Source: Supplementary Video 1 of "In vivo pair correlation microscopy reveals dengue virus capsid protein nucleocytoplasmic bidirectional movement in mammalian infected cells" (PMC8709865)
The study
The authors follow the dengue virus (DENV) capsid (C) protein in living baby hamster kidney cells (BHK-21). They transfect the cells with RNA of a recombinant full-length DENV genome in which C is fused to the red fluorescent protein mCherry, and use fluorescence fluctuation analysis of confocal line scans to study how C moves within and between the cytoplasm and the nucleus.

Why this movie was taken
The file has no descriptive caption. It is the only movie identified here and probably shows cells transfected with DENV C-mCherry RNA, but a control expressing mCherry alone from a plasmid cannot be excluded. It is a single greyscale panel, most likely confocal mCherry fluorescence; if so, brighter pixels mean more C-mCherry. Cells were kept at 37 °C in 5% CO2, and the paper says observations were performed immediately after adding the transfection reagent. There are 30 frames; frame interval, total duration, start time and scale are not given, and no clock or scale bar is visible.
Question the movie was meant to answer (inferred): where in the cells is the fluorescent signal found, and do its amount and distribution change over time?

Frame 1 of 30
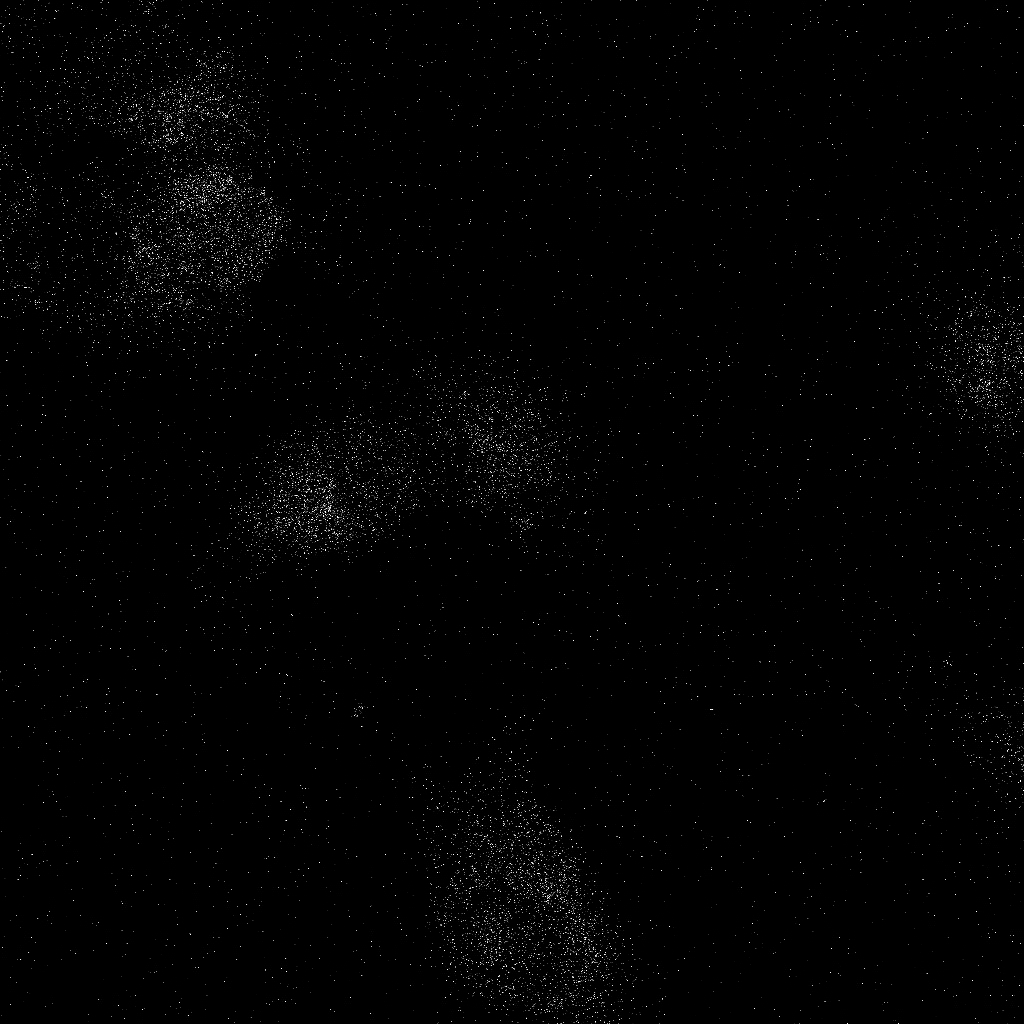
These are baby hamster kidney cells, probably carrying dengue genomic RNA that encodes capsid (C) fused to mCherry. The RNA is positive-sense, so ribosomes can read it directly in the cytoplasm without a nuclear step. In dengue infection generally, the polyprotein is made at the ER and proteases release C, a small, basic, RNA-binding dimer. C packages the genome beside ER membranes, associates with lipid droplets, and also enters nuclei and often nucleoli, although the virus replicates in the cytoplasm. The experiment asks where C-mCherry accumulates and whether it crosses the nuclear envelope over time.

At this point the cells hold very little fluorophore: even brightened, they appear only as sparse photon counts, in about half a dozen hazy bodies above an almost empty background. Most bodies show only modestly denser patches that I cannot assign to a compartment. In the lowest cell, though, counts thin out over an oval and are about twice as dense in one patch inside it, which fits a nucleus whose nucleolus already holds some C. Autofluorescence usually spares nuclei, so it would not easily explain that patch, although it may supply much of the rest. With a construct of this kind in earlier work, C-mCherry was first detectable about 1.5 h after RNA transfection and nucleolar by 2 h (PMC7260208), so filming may have begun around such a stage; no clock confirms it.

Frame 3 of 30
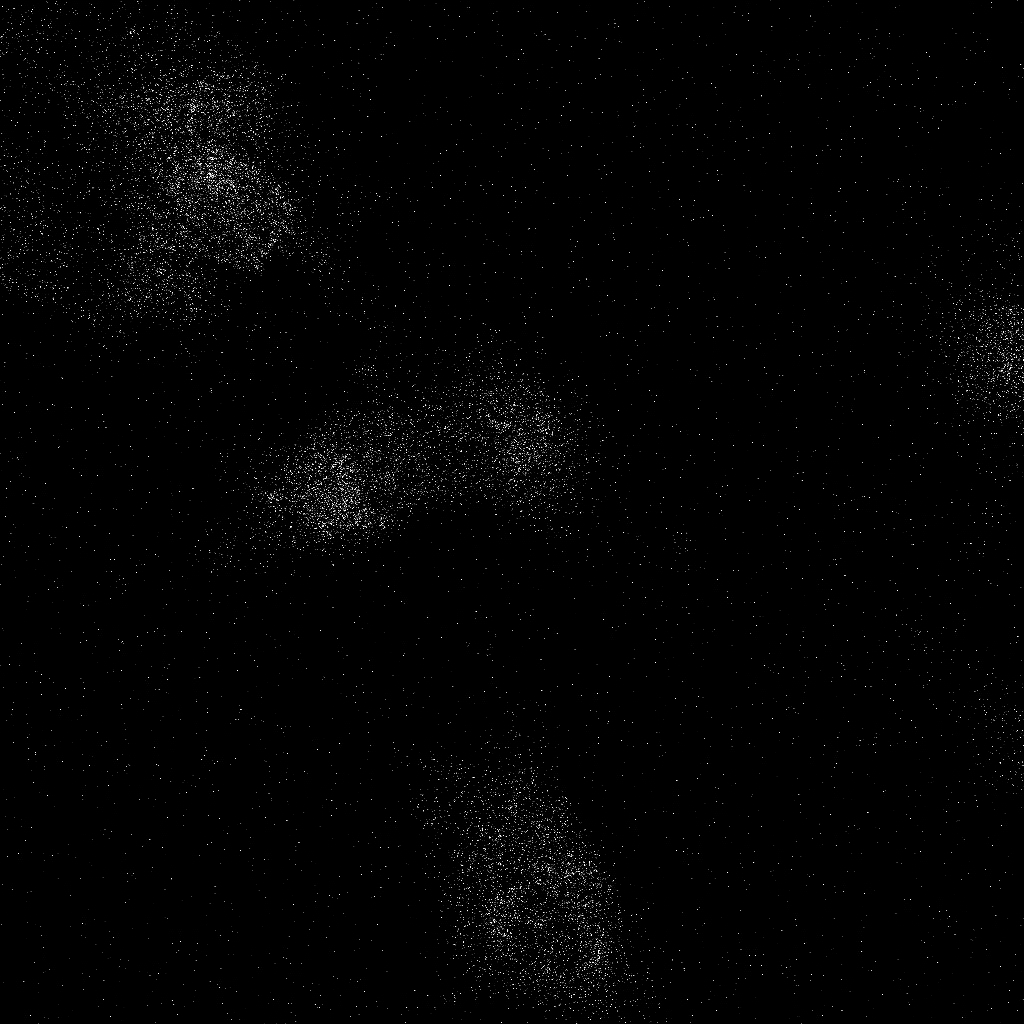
The cells stay attached and their fluorophore content rises modestly, by roughly a quarter to a third since frame 1 while the background does not rise. This fits early C-mCherry translation and maturation, though focus and cell thickness could contribute. Most bodies shift a little in the same direction, which fits stage drift better than migration.

The upper cluster begins to resolve into separate cells: a compact oval body stands out from a dimmer lobe below it, probably the cytoplasm of an adjoining cell, and from the hazy cell above. Better photon statistics explain that at least as well as rounding or retraction. Faint signal also fills more of the gap between the two central cells, perhaps thin cytoplasm in contact or simply too dim to register before.

The lowest cell keeps its dimmer oval inside a denser rim, and a patch more than twice as dense as the oval lies within it. That is the pattern expected of a nucleus poor in free C with a nucleolus that binds it. Counts are too sparse to judge nuclei in the other cells.

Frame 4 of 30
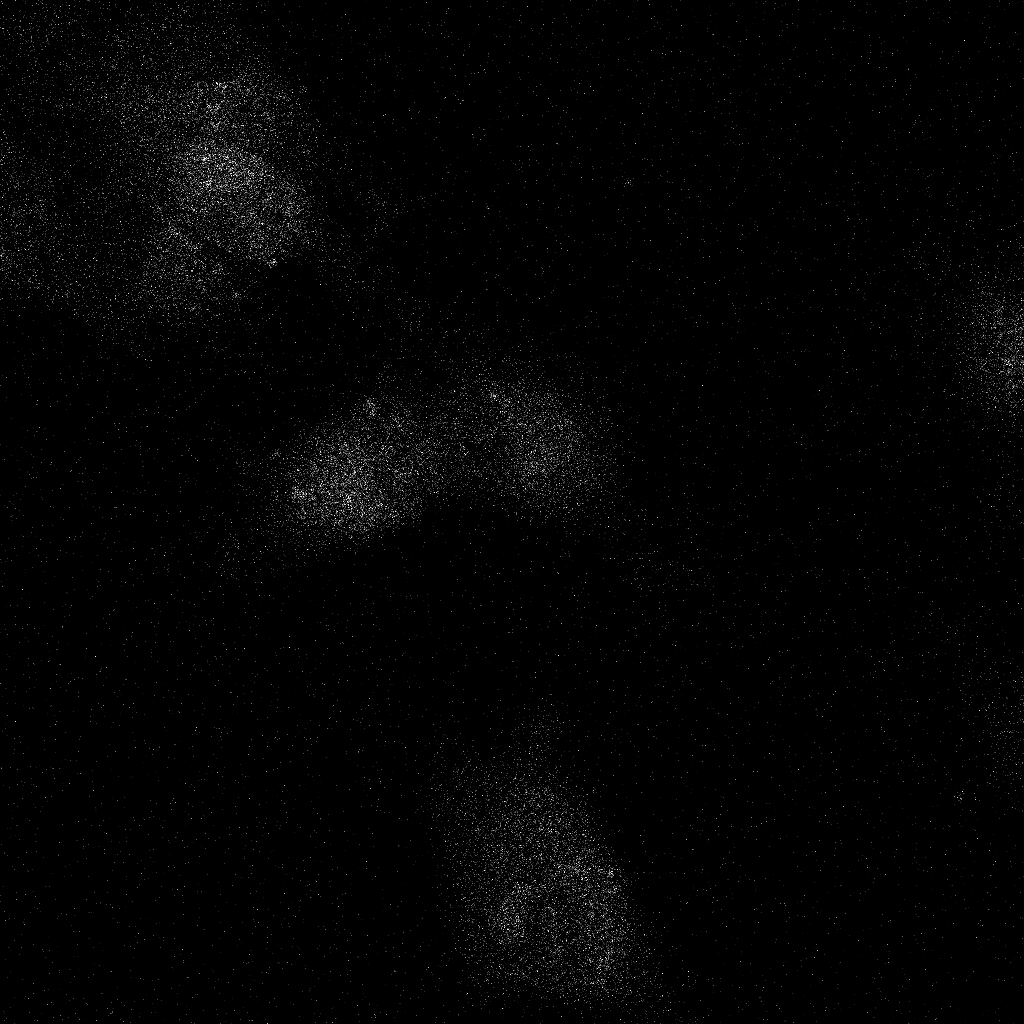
The cells' faint fluorophore signal becomes denser and less uniform, partly because this frame is less noisy than the ones before. In the lowest cell, C-mCherry now looks clearly nucleolar: a curved patch more than twice as dense as its surroundings sits inside a dimmer oval, in the same place within the cell as in earlier frames. Some C has therefore probably crossed the nuclear envelope and been held by nucleolar RNA and proteins, while little stays free in the nucleoplasm. The other nuclei remain too poorly resolved to judge.

A few small clusters of counts also stand out: on the upper edge and outer end of the left central cell, near the top of its right neighbour, at the lower tip of the upper oval cell, and along one side of the lowest cell. If real, these could be C on lipid droplets or ER-associated sites, as in other dengue-infected cells. Autofluorescent lysosomes, or transfection complexes taken up into endosomes, would look the same, and none can yet be followed across frames.

Sparse signal also extends between the upper cluster and the central pair, probably from thin cytoplasm that was too dim to register before.

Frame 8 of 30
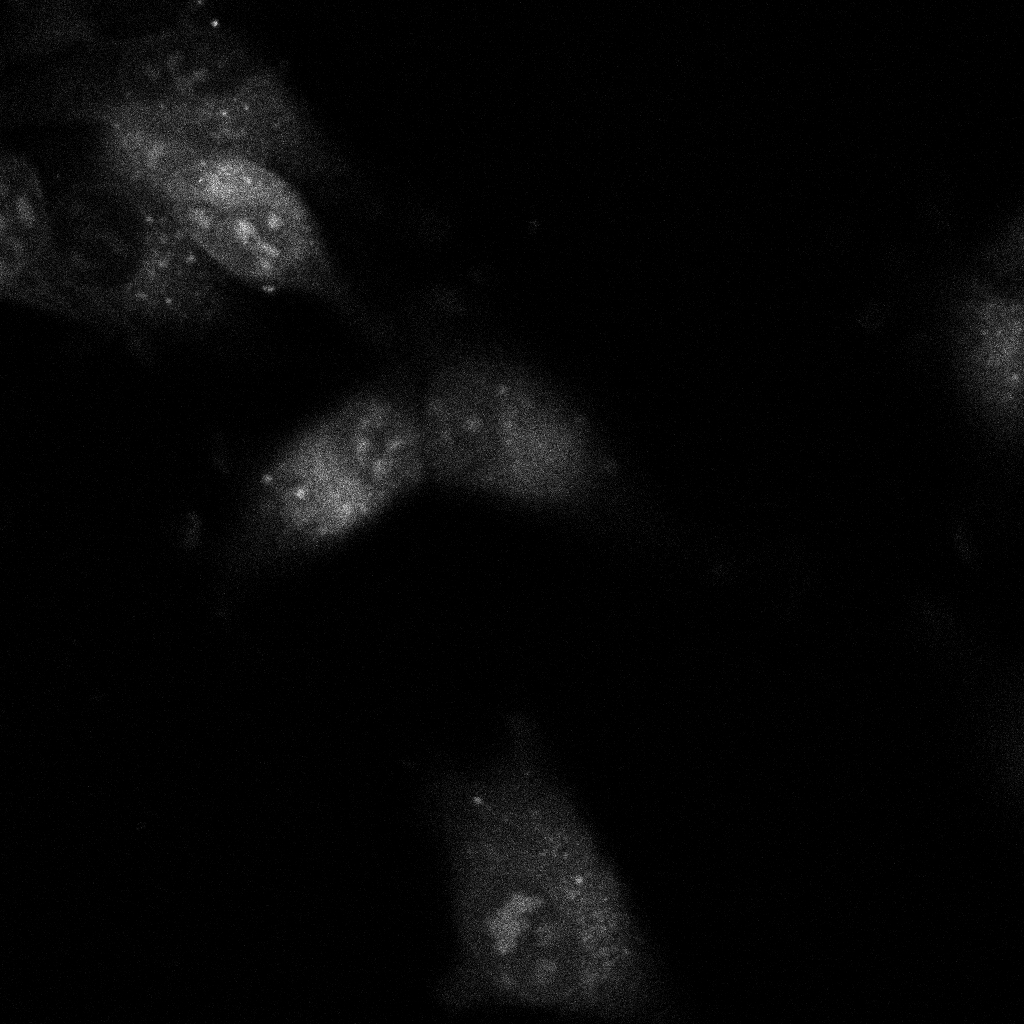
The capsid fusion is now clearly concentrated in nucleoli: C-mCherry fills several compact bodies inside dimmer nuclei in the upper and left central cells, and one large irregular body in the lowest cell. mCherry alone spreads through BHK cells without collecting in one place (PMC7260208), so this favours the fusion over the control. C probably diffuses or is imported through nuclear pores, and its basic residues hold it on nucleolar RNA and proteins.

The photon noise drops abruptly between frames 4 and 5, so much of that step is an acquisition change that reveals nucleoli too dim to resolve in most cells before. The lowest cell's nucleolus was already discernible. From frame 5 to 8, the upper cell's nucleoli brighten steadily, by more than half, consistent with continued build-up.

Cytoplasmic C-mCherry still exceeds the nucleoplasmic signal in the left central cell. Cytoplasmic puncta shift position between frames, as lipid droplets or endosomes would. The upper cell also extends a thin process toward the central pair, reaching it around frame 7.

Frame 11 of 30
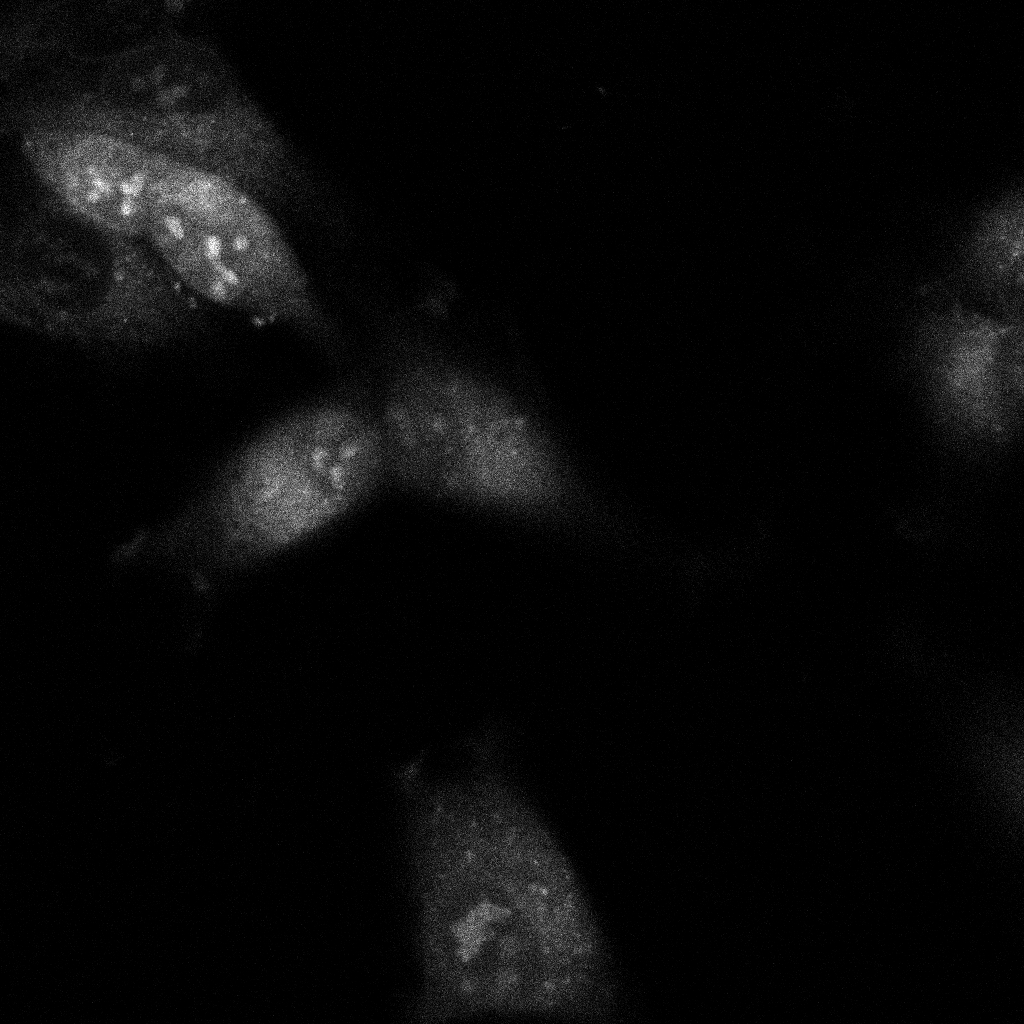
C-mCherry keeps building up in the upper cell, where the nucleoli brighten at each step and now stand out clearly from the nucleoplasm. The surrounding nucleoplasm and cytoplasm brighten too, so new synthesis and mCherry maturation probably feed the whole cell while nucleolar RNA and proteins retain a share. The left central cell follows: its nucleoli sharpen and its nucleus is less dim against the cytoplasm, which fits continued entry, though a focus change could contribute. Its cytoplasmic puncta fade or leave the focal plane.

A second nucleus with several bright nucleoli emerges beside the upper cell's nucleus in frames 10 and 11. A hazy patch already lay there, so it probably moved into focus; it could belong to an abutting neighbour or the same cell. No mitotic stage is visible to suggest division.

Accumulation is uneven. The adjacent cell's nucleus is still dark overall, yet faint streaked bodies inside it, about twice its nucleoplasm, are slowly brightening, so a little C probably reaches its nucleoli too. The lowest cell's large nucleolus gains only about a tenth. The left central cell also extends thin processes from its outer end.

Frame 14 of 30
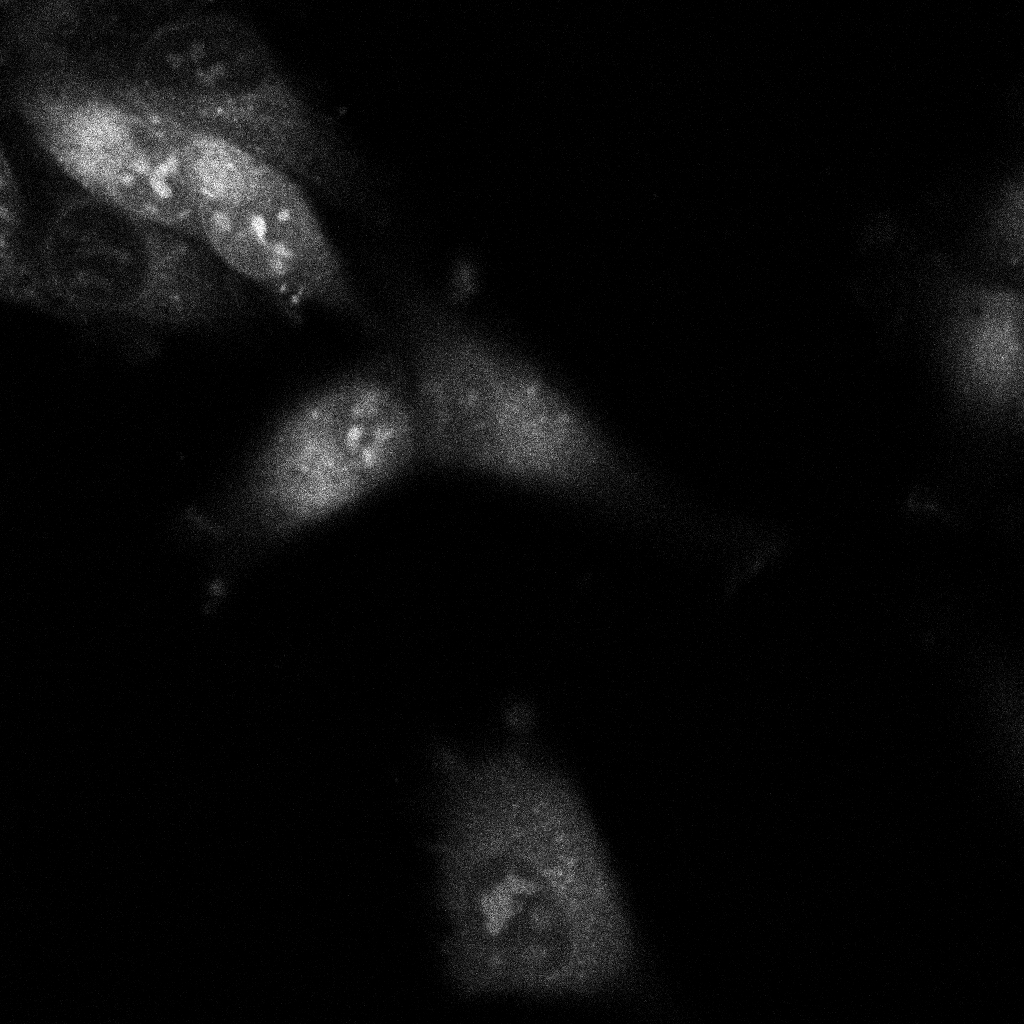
The capsid fusion keeps building up in the strongest expressers, as expected if ribosomes keep supplying C-mCherry while some continues to bind nucleolar RNA and proteins. In the upper pair the cytoplasm now gains faster than the nucleoli: a dense mass beside each nucleus is brighter than the nucleoplasm and rivalled only by the nucleoli. It could be ER-rich cytoplasm where C is made, or simply the thickest part of the cell. A dark seam separates the two bodies, each with its own nucleus, so the second nucleus most likely belongs to an abutting neighbour. That nucleus's separate nucleolar bodies look joined into a branched mass in frames 12 and 13, then resolve into a curved body and rounder ones; they may touch and part, or tilt through the focal plane.

The left central cell brightens in both compartments, its nucleoli more distinct. In the lowest cell and two weak neighbours of the upper pair, nuclear outlines emerge with nucleoplasm darker than cytoplasm, yet the lowest and topmost nuclei still hold bright nucleoli. Nucleolar binding can therefore enrich C even where little is free in the nucleoplasm. The right central cell's long process shows a changing tip, probably actin-driven ruffling.

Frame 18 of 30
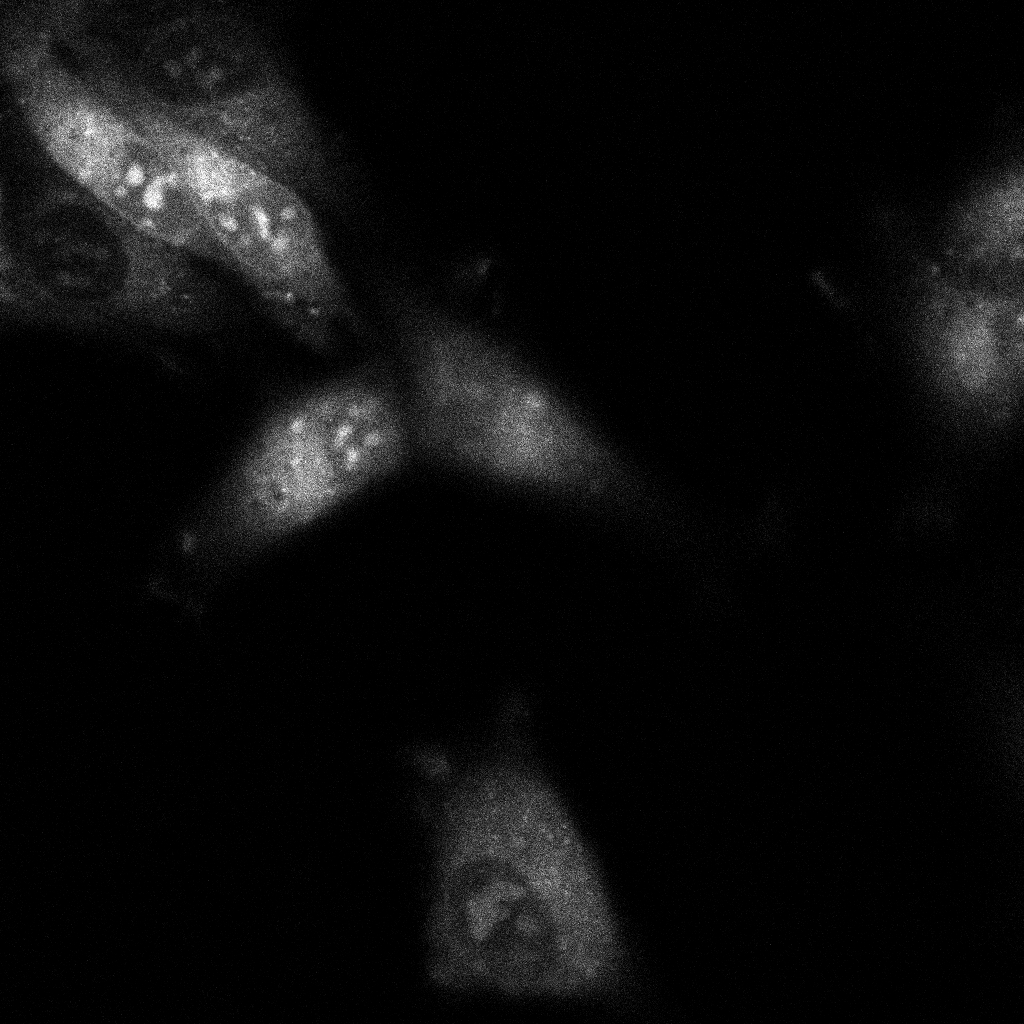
C-mCherry is still accumulating, but where it goes now differs between cells. The left central cell gains about 15% and its cytoplasm and nucleoli both brighten. In the upper pair, one nucleus's nucleoli also gain about 15%, while the other's slip slightly as the dense cytoplasm beside them brightens. The slower rise could reflect supply nearing turnover and bleaching.

The lowest cell changes most clearly: its cytoplasm brightens by about a fifth while its large nucleolus dims by about a sixth, so the two reach equal brightness at frame 18. Its nuclear outline stays clear and average nuclear signal hardly changes. New C therefore seems to stay in the cytoplasm, and the nucleolus may be releasing some to the nucleoplasm, though its brightest part may also be slipping out of the focal plane.

In the left central cell the nuclear boundary sharpens and small dark holes appear in the cytoplasm from frame 15, alongside bright puncta. The holes are probably vacuoles, endosomes or lipid droplet cores that exclude C; without a lipid marker they can't be told apart. The upper pair's lower end stretches toward the central cells, and ruffles come and go at the left central cell's outer tip.

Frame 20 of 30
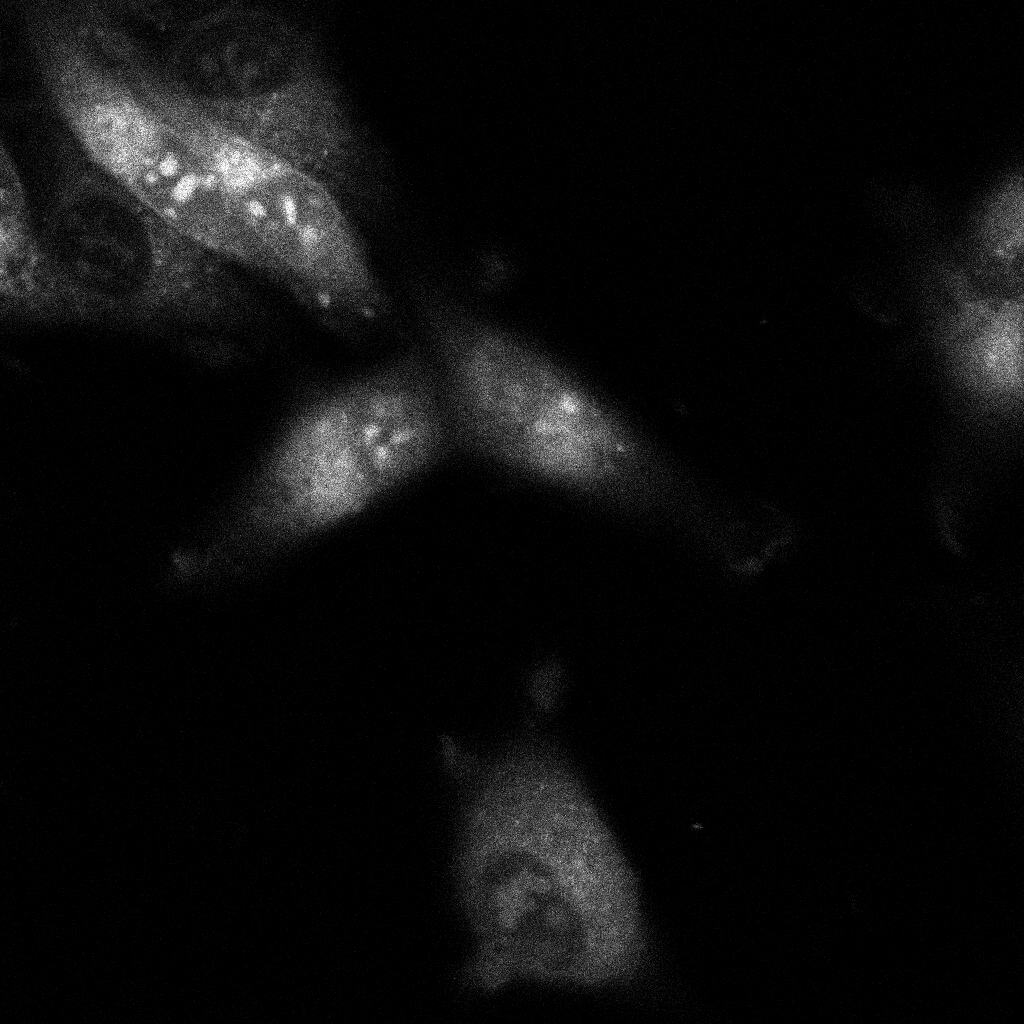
C-mCherry increases most in the right central cell, whose brightest region gains about a quarter in two frames. A compact bright body and denser patches now lie beside a dimmer oval that may be its nucleus; these could be C-rich cytoplasmic structures or nucleoli, as its boundary is too faint to decide. A focus change could add to the gain.

The upper pair's nucleoli remain its brightest sites, shifting slightly in outline with no clear net rise, which fits lasting nucleolar retention, probably with C molecules continually exchanging. The seam between the two nuclei fades at frame 20, but a short dark cleft remains between the far ends of the two bodies, so two overlapping cells are still likelier than one binucleate cell.

The topmost cell now follows the lowest: its nucleoli dim while its cytoplasm does not, so cytoplasmic C pulls ahead in both. The left central cell loses its cytoplasmic holes and most puncta, which a small focal shift could explain.

The lowest cell extends a thin process in frame 19 that looks shorter and blunter by frame 20, while the right central cell's process shows a curled, probably actin-driven ruffle. A cell entering view beside the dark-nucleus neighbour reflects field drift.

